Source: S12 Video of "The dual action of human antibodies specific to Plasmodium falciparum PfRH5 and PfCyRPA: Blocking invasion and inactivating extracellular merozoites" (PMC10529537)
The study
The authors film live blood-stage P. falciparum (clonal 3D7 parasites) with human red blood cells in the presence of monoclonal antibodies against the parasite proteins PfRH5 or PfCyRPA, or a control antibody (EBL 040, against Ebola virus). They follow merozoites, the small forms released from schizonts that enter red blood cells, and the red blood cells they meet, for up to about 20 min.

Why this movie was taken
It follows one merozoite and one red blood cell with the whole anti-PfCyRPA antibody Cy.003 at 250 µg/mL. It is a single greyscale panel with no fluorescent marker mentioned. An arrow added by the authors marks the merozoite of interest. The printed clock runs from 0 to 825 s, about 0.25 s per frame, with many repeated frames; playback is 10x live speed. Zero on the clock is not defined. No scale is given.

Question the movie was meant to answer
With Cy.003 present, how do the marked merozoite and the red blood cell behave over time, in position, shape and contact with each other?

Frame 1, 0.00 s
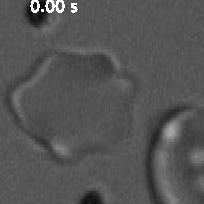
The system is a *P. falciparum* merozoite meeting a human red blood cell, a soft, nucleus-free bag of haemoglobin whose membrane rests on a spectrin skeleton. From other work, a merozoite freed by schizont rupture attaches within seconds, often dents and wraps the host membrane, and turns its apical end inward. PfRH5, held in a complex with PfCyRPA and PfRIPR, then engages basigin on the red cell. After that a tight AMA1–RON junction forms, and the parasite's actomyosin motor drives it inside, usually in under a minute. The red cell often crenates afterwards and later recovers. Cy.003 binds PfCyRPA, so the movie tests which of these steps still happen when that complex is targeted.

At time zero the central red cell is thin and spread, with a smooth interior but an angular, shallowly scalloped edge. It is not a smooth disc, yet it lacks the spicules of full crenation. The authors' wider-field movie of the same event places this moment about 22 s after schizont rupture and shows this cell already scalloped before rupture, so the shape precedes parasite contact. The small bright bulge on its lower margin is probably a membrane fold. The neighbouring red cell carries several bright bodies, which in that wider view are freshly released merozoites lying against it; it need not be infected. No merozoite has reached the central cell yet.

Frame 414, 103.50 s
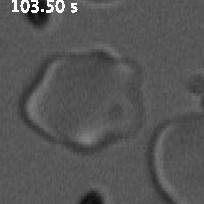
The marked merozoite attaches, works the host membrane hard and then very probably enters, so Cy.003 has not stopped this parasite outright. A free merozoite sits between the two cells at 9 s and reaches the host's right lower margin by 12–13.5 s. From about 16.5 to 31.5 s bright and dark folds radiate around it as the membrane buckles and partly wraps it. It rounds up near 36 s, the membrane buckles again at 39–45 s, and by 46.5 s it is compact and round, as if seen end-on after apical reorientation.

From about 51 s the bright body dims steadily inside a dark halo, is almost gone by 60 s and is a faint dark spot in the same place by 63 s. The authors' control merozoites pass through the same sequence as they enter, so gradual entry along the line of sight is the best reading; a slow sinking out of focus alone could look similar. Counted from 46.5 s, entry takes roughly 15 s. In untreated cultures of other work, the stage before entry averages 9–13 s and entry 10–11 s (PMC4344246), so both look slow here, although a single event cannot show that the antibody is the cause.

The dark spot persists to 103.5 s. The host keeps broad lobes without spicules, so crenation has not begun. The bright lower bulge stays put and is probably a fold. The neighbour loses its bright bodies, and a dark pigment-bearing remnant, probably the schizont's residual body, drifts across it at about 50–83 s.

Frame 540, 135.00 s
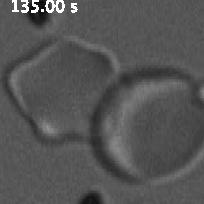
The neighbouring red cell, beside the host since the start, thickens or folds from about 123 s and moves onto the host's merozoite-bearing side, touching or overlapping its margin by 129 s. I call it the newcomer because it now joins the host. By 135 s the host has shifted away and become more angular. This is probably passive in part: flow and jostling move the cells, and the thin spectrin-backed membrane yields when pushed. Early crenation could add to it, since its edges are starting to hollow between the lobes, but no spicules have formed.

Before the collision, the faint dark spot left by the marked merozoite keeps its place near the host's right lower margin, ringed by a paler zone at about 120 s, fading at 124.5 s and returning by 127.5–129 s. This fits a parasite that has just gone in, seen as a dark body as in the authors' control invasions, better than one that detached. At 135 s the overlapping cell hides that site, so its absence there does not show release. The small bright body on the newcomer's far margin is probably another merozoite, but its identity is not shown.

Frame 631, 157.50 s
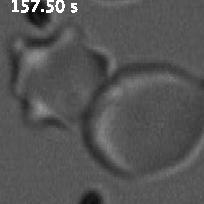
The first red cell is now crenating. Between 135 and 153 s its straight edges slowly become concave between sharpening lobes, then by 157.5 s it has abruptly contracted in outline and thrown out several blunt projections with deep hollows between them. The newcomer, in the same medium and still touching it, stays smooth and round, which argues against a bath-wide osmotic or pH effect and against simple pushing. Some of the angularity at 135 s was probably early crenation.

In other live-imaging work, echinocytosis follows most invasions and starts on average 31–38 s after entry ends; it still occurs when the AMA1–RON2 junction is blocked, but not when PfRH5–basigin binding is blocked (PMC4344246). So it does not prove entry, but it does suggest that enough PfRH5–basigin engagement took place despite Cy.003. Here the slow hollowing begins about 75 s, and the abrupt contraction about 90 s, after the parasite seemed to go in, which is late by that standard. Calcium entry, ion and water loss and an altered membrane–skeleton balance are possible drivers; none is measured. The faint round feature inside the near margin is probably the merozoite.

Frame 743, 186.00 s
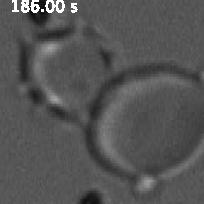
The first red cell moves further along the crenation pathway, from a flattened, deeply lobed form towards a compact, rounder echinocyte. Between about 162 and 177 s its broad lobes shrink into short, narrow projections and the hollows between them flatten, while a curved inner rim develops around the body; after that it changes little. Recovery would probably spread the cell back into a disc, so I read the smoother outline as progression. Membrane is probably being drawn into small spicules as the cell rounds, with continuing ion and water loss a possible driver. The newcomer stays smooth throughout, which further supports a local trigger.

A faint dark patch still appears intermittently inside the crenated cell, on the side where the merozoite went out of sight, so it is probably that parasite, though too faint for its form to be read. The small bright point where the two cells meet could be a spicule tip or an attached parasite. A separate bright body reaches the newcomer's lower margin by 186 s. It may be another merozoite, but the newcomer shows no clear response yet.

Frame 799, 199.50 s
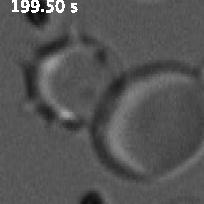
The first red cell now holds its echinocyte form: it stays compact with short spicules at steady spacing around its rim, tightening only slightly, so the fast phase of crenation appears over and recovery has not begun. Whatever drove the shape change, probably ion and water loss with altered membrane–skeleton balance, is still sustained.

The newcomer's margin flattens where it faces the crenated cell, clearly from about 192 s, while the rest of its outline stays smooth. This is probably mechanical: a soft red cell yielding against a rounder, stiffer neighbour as the pair jostles. It does not look like spreading crenation.

The bright body at the newcomer's lower margin pulls slightly away by 187.5 s, lingers close by and is gone by 192 s. If it was a merozoite, it made only brief contact, though it could have left focus.

The faint dark patch recurs in the same part of the crenated cell and moves with it, which favours the merozoite held in or on this host over passing debris. It is too faint to show whether the parasite is changing form.

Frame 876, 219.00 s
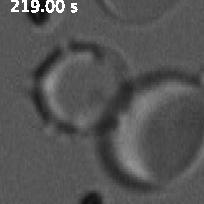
The crenated red cell remains a compact echinocyte, so neither recovery nor further collapse is evident. Its spicules and the bright patch at its lower margin shift together around the rim, suggesting that the whole cell slowly rolls rather than forming new projections. By 219 s the spicules look blunter, but this tilt could foreshorten them, so I would not yet call it membrane relaxation.

From about 213 to 219 s, the newcomer's contact edge becomes locally notched, with dark points where the two cells meet, while its free margin stays smooth. The echinocyte's spicules probably press into or overlap its softer membrane, which fits the mechanical explanation better than spreading crenation.

The faint dark patch still comes and goes inside the crenated cell and is clearest near 216 s; it is probably the merozoite, with no form resolved. A bright body sits at the newcomer's far margin from about 208.5 s and stays there to 219 s as far as the edge of view allows. It is probably an attached merozoite, but no host response follows by 219 s.

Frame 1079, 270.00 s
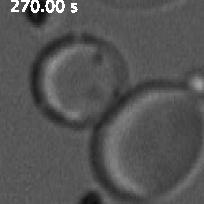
The crenated red cell is losing its spicules. From about 228 s the breaks and points around its rim soften gradually, and by 270 s the margin is almost a smooth circle, with one small gap at the top. Because the outline does not shrink and may widen slightly, I favour early recovery, in which ion and water balance and membrane–skeleton tension are probably being restored. A sphero-echinocyte reabsorbing its spicules could look similar, and the cell has not regained its spread form. The blunting at 219 s was therefore probably real relaxation, not just tilt.

The newcomer overlaps this cell, most clearly around 252–261 s, then slides back to simple edge contact by 270 s. The notches in its margin vanish, so they were probably mechanical or an overlap effect, although a dark point remains at the contact edge.

A dark dot just inside the recovering cell's upper rim becomes more distinct and keeps its place. It lies away from the side that took the merozoite, so a spicule remnant is more likely than the parasite. The bright body on the newcomer's far margin recurs through most of the interval. It may be an attached merozoite, yet that cell does not crenate.

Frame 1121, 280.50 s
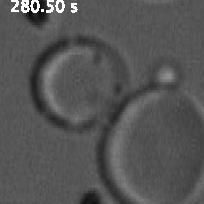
The newcomer red cell is probably turning while it holds a small bright body at its margin, which strengthens the idea of an attached merozoite. Between 270 and 280.5 s the cell slips slightly away from its neighbour, yet the body travels the other way around the rim, toward that neighbour, and stays next to the membrane. The oval cell's long axis appears to swing the same way, so rotation carrying a bound parasite fits better than drifting debris. Slow movement of the parasite over the surface remains possible. This body is not the marked merozoite, which was last seen inside the other cell's outline. The newcomer neither crenates nor wraps it, and no entry is seen.

The first red cell remains smooth and nearly round without widening, so recovery appears to have paused short of its spread form. The dark dot inside its upper rim persists. A second dark point near the contact edge stays in place as the newcomer slips away, so it probably belongs to this cell, perhaps as a spicule remnant.

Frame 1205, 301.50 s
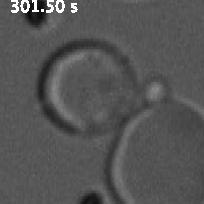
The small body attached to the newcomer, probably a merozoite, is carried into the cleft between the two red cells. It moves steadily around the newcomer's margin until about 294 s, when it appears to touch both cells. By 297 s it has backed off slightly as the first cell shifts toward it, then it holds. Staying on the newcomer through both movements supports real adhesion, with cell rotation and jostling the likely motor. Transfer to the first cell is not shown, and neither cell wraps it, crenates or takes it in.

The first red cell stays smooth and does not widen, so recovery remains incomplete. Between 291 and 297 s its rim gap closes and the dark points near its contact side fade, while a dark point appears higher on the rim and the bright lower patch shifts toward the newcomer. This suggests the cell rolled or tilted, although spicule remnants may also be flattening. My earlier view of the inner dot as a stable feature is weakened. A separate faint dark patch inside the contact side is a better candidate for the marked merozoite.

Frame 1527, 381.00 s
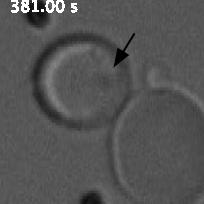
The first red cell is settling into a smooth, near-spherical form. The last irregularities on its rim fade, yet over these 80 s its outline keeps the same radius, roughly a quarter smaller in projected area than before crenation, and never regains a spread disc. This weakens my earlier preference for recovery: the cell may instead be absorbing its spicules as a sphero-echinocyte, perhaps because ion and water balance or membrane–skeleton tension is still disturbed.

By 367.5 s the authors' arrow points just inside this cell's right margin, at the faint dark patch I have followed, so they probably place the marked merozoite there rather than on the newcomer. With the earlier entry-like dimming, a dark body kept inside this cell is the simpler reading; a merozoite embedded in the upper or lower face would project onto the same spot.

The other small body stays at the newcomer's margin as that cell slides back into contact, supporting adhesion. It is already dim by 324–330 s, varies after that, looks dark at 367.5 s and is faintly elongated by 381 s, probably through tilting or a focus change. The newcomer neither crenates nor engulfs it.

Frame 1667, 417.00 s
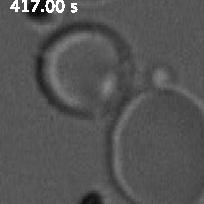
The marked merozoite is still held by the first red cell. A body comes into clear focus at the authors' arrow, faint at 393 s and distinct from about 396–399 s, beside the dark patch I had followed, which was probably this parasite or membrane shadowed next to it. From 399 to 411 s it shifts around just inside the cell's margin toward the newcomer; by 417 s the cell has backed slightly away and the body has moved with it. The host probably rolled, carrying a bound parasite. The break opening in its lower rim near the body fits a tilt, or local membrane deformation there.

The change from dark to bright probably reflects a new depth as the host turns. The bright, compact-to-elongated look resembles the body outside the newcomer, so a merozoite embedded in the upper or lower face remains possible. Against that, it dimmed and went dark earlier as the control parasites do on entering. In other work, merozoites whose junction was blocked also looked embedded in the red cell yet never became rings (PMC4344246), so incomplete entry is a guess I keep open.

The host stays near-spherical without respreading. The newcomer's body brightens again in place, supporting the idea that its earlier dimming was focus or tilt; that cell stays smooth.

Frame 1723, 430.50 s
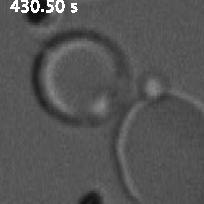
The first red cell is rocking in place and carrying the marked merozoite with it. From 417 to about 423 s the parasite swings around the inside of the host's outline, away from the newcomer and toward the lower rim, and the break in that rim shifts the same way. It then swings partly back by 429 s. Shared movement that reverses fits a rolling host with a bound parasite better than parasite gliding, and it supports my rolling explanation. The parasite keeps its size and elongated shape apart from brief blurring at 426 s. It shows no progressive entry, and whether it lies inside the cell or on its face remains unresolved.

The lower break narrows by 430.5 s, so it was probably tilt or a shallow deformation, not lasting membrane damage. The host stays near-spherical, without respreading.

The newcomer's attached body moves around its margin back toward the first cell, probably as the newcomer turns. That cell's near edge becomes slightly angular after 429 s, which could be tilt or passive bending; it has no spicules, so I would not call it crenation.

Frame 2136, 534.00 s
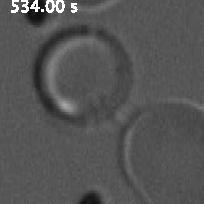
The first red cell still holds what is probably the marked merozoite. The body shifts toward the lower rim by 481.5 s, returns by 499.5 s, and is farther round on the opposite lower side at 534 s, lying along the inner rim. Repeated reversals still suit a rocking host carrying a bound parasite, although the last, larger move could include parasite movement, or the bright rim itself could be mistaken for it. The body never projects beyond the host's outline, which slightly favours an internal position, but one on the upper or lower face fits too. It stays compact, with no recognisable ring form.

The host remains smooth and near-spherical, so its volume or membrane–skeleton balance has probably not recovered.

The newcomer's attached body reaches the cleft by 465 s, then becomes faint; a small body there at 534 s may be the same parasite, turned or out of focus. The newcomer's edge is rounded again, so its angularity was transient, probably tilt or bending, and it shows no crenation.

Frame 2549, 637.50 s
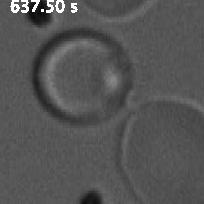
The first red cell still carries the compact body that is probably the marked merozoite, and most likely turns with it. The body lingers along one lower side until about 577 s, crosses the bottom by 588 s and reaches the side facing the newcomer by 619.5 s, where it holds. Since it separates from the bright inner rim, this is a discrete feature and not the rim highlight I allowed for at 534 s. A membrane dimple or remaining fold is still possible, especially with dark patches flanking it at the end.

Throughout this wide arc, more than a third of a turn, it stays within the host's outline, just inside the rim. That fits an internal parasite under the membrane; turning about a vertical axis would also keep a face-bound one inside. No growth or ring form is seen, and the host stays near-spherical without respreading.

The newcomer's attached body, distinct again from about 540 s, appears to touch both cells, then varies in brightness after about 609 s and is faint by 637.5 s, probably through tilt or focus. It may be bridging them by adhesion, but neither membrane wraps it and the newcomer remains smooth.

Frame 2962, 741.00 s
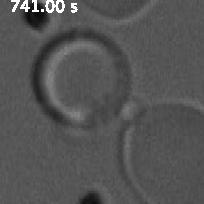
The first red cell is probably rolling back, carrying the marked merozoite along the reverse of its last arc. The body lies beside the newcomer at 654 s, is briefly blurred near 675 s, passes along the lower side by 688.5–696 s and reaches the far lower side by 705–723 s. Another reversal supports a bound parasite moved by its host, although independent parasite movement is not excluded. Its spread and dimming, most obvious at 675 and 705–732 s, probably reflect a change in depth, not growth. By 741 s only a small bright patch remains, merging with the inner rim, so I am less sure it is still the parasite. No ring form is seen, and the host stays near-spherical.

The newcomer's attached body is visible in the cleft at 643.5 s, sharp at 675 and 723 s and dimmer in between, and sits deeper between the cells at 741 s. It stays there as the cells' margins separate slightly, which strengthens adhesion and possible bridging, though a hold on both cells is unproven. Neither membrane wraps it, and the newcomer remains smooth.

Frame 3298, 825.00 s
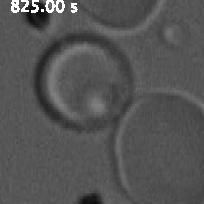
The two parasites now behave differently: the newcomer loses its attached body, probably a merozoite, while the first red cell keeps the marked one. The newcomer's body is at the cleft at 763.5–768 s and on the newcomer's upper margin at 783–784.5 s, then comes off abruptly by 787.5 s. Loose in the medium, it jumps between frames, passing beside the first cell and over the newcomer's edge at 805.5 s without being recaptured, and is well away by 819–825 s. Such irregular movement fits Brownian drift of a free parasite rather than motility. This corrects my suggestion of stable bridging: its hold, though minutes long, was reversible and probably never reached a tight junction.

The bright patch in the first cell grows distinct again at 780–793.5 s, spreads at 801–810 s, then separates from the rim as a compact body by 825 s, so it probably was the marked parasite. It is kept through all this jostling, including a third red cell that touches the host's upper margin from about 754 s. That fits an internal parasite or a very firm hold. No ring form appears, and the host ends smooth and near-spherical, about 11 min after crenating, without respreading.

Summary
A *P. falciparum* merozoite normally attaches, deforms its red cell, engages basigin through the PfRH5–PfCyRPA–PfRIPR complex, forms a tight junction and drives itself inside. Cy.003 targets that complex. Here the marked merozoite reaches a red cell that was already scalloped at 12–13.5 s, buckles its membrane in two bouts (about 16.5–31.5 and 39–45 s), and turns end-on by 46.5 s. It then fades into a faint dark spot by 60–63 s, as control merozoites do on entering. The neighbouring red cell moves onto the host from 129 s. The host crenates, slowly and then abruptly at 153–157.5 s, becomes a compact echinocyte by about 177 s, and loses its spicules between about 228 and 270 s. It never respreads, staying near-spherical to 825 s. The authors' second arrow marks the parasite within its outline from about 365 s. A compact body, clear from 396–399 s, then shifts back and forth inside the rim, probably as the host rolls. Another merozoite-like body stays on the neighbour for minutes and comes off at about 785–787 s without making that cell crenate.

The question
The movie answers this largely. With Cy.003 present, the merozoite contacts the host (12–13.5 s), deforms it for about 30 s and very probably enters (about 46.5–63 s). The authors' wider-field movie of the same event labels it a successful invasion lasting 17 s, against 10 s for the control. The host crenates (153–186 s), then smooths into a lasting near-sphere with roughly a quarter less projected area (270–825 s). The parasite stays with it, compact and within its outline, with no ring form to 825 s. Its continuity between 63 and 365 s rests on a faint dark spot, and the view cannot fully exclude a merozoite embedded in the upper or lower face. One event cannot assign the slow timing or the outcome to Cy.003.

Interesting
First, every step looks slow. In untreated cultures the stage before entry averages 9–13 s, entry 10–11 s, and crenation starts 31–38 s later (PMC4344246); here they take about 33, 15–17 and 75–90 s. Cy.003 may hinder the complex without fully blocking it. The times are clear for this event; the cause is a guess. Timing many invasions with control antibody and Cy.003 doses would test it.

Second, the host loses its spicules without respreading. Echinocytes usually regain their disc in 5–10 min, but when AMA1–RON2 binding is blocked they often stay misshapen for 30 min (PMC4344246). Imperfect junction formation, with rhoptry material left in the membrane, or lasting ion imbalance could explain this; so could the cell's scalloped start. The shape is clear, the cause a guess. Volume imaging, membrane dye and RON4 staining would separate these.

Third, the parasite shows no ring form by 825 s, about 12–13 min after entry, whereas the control's two parasites change form within about 2–3 min. Delayed development, damage or an outside position could each explain it, and the low resolution may hide a ring. Labelled parasites and three-dimensional imaging would tell. The neighbour's merozoite, which held for minutes and then left without crenation, suggests that adhesion alone does not trigger the host response.

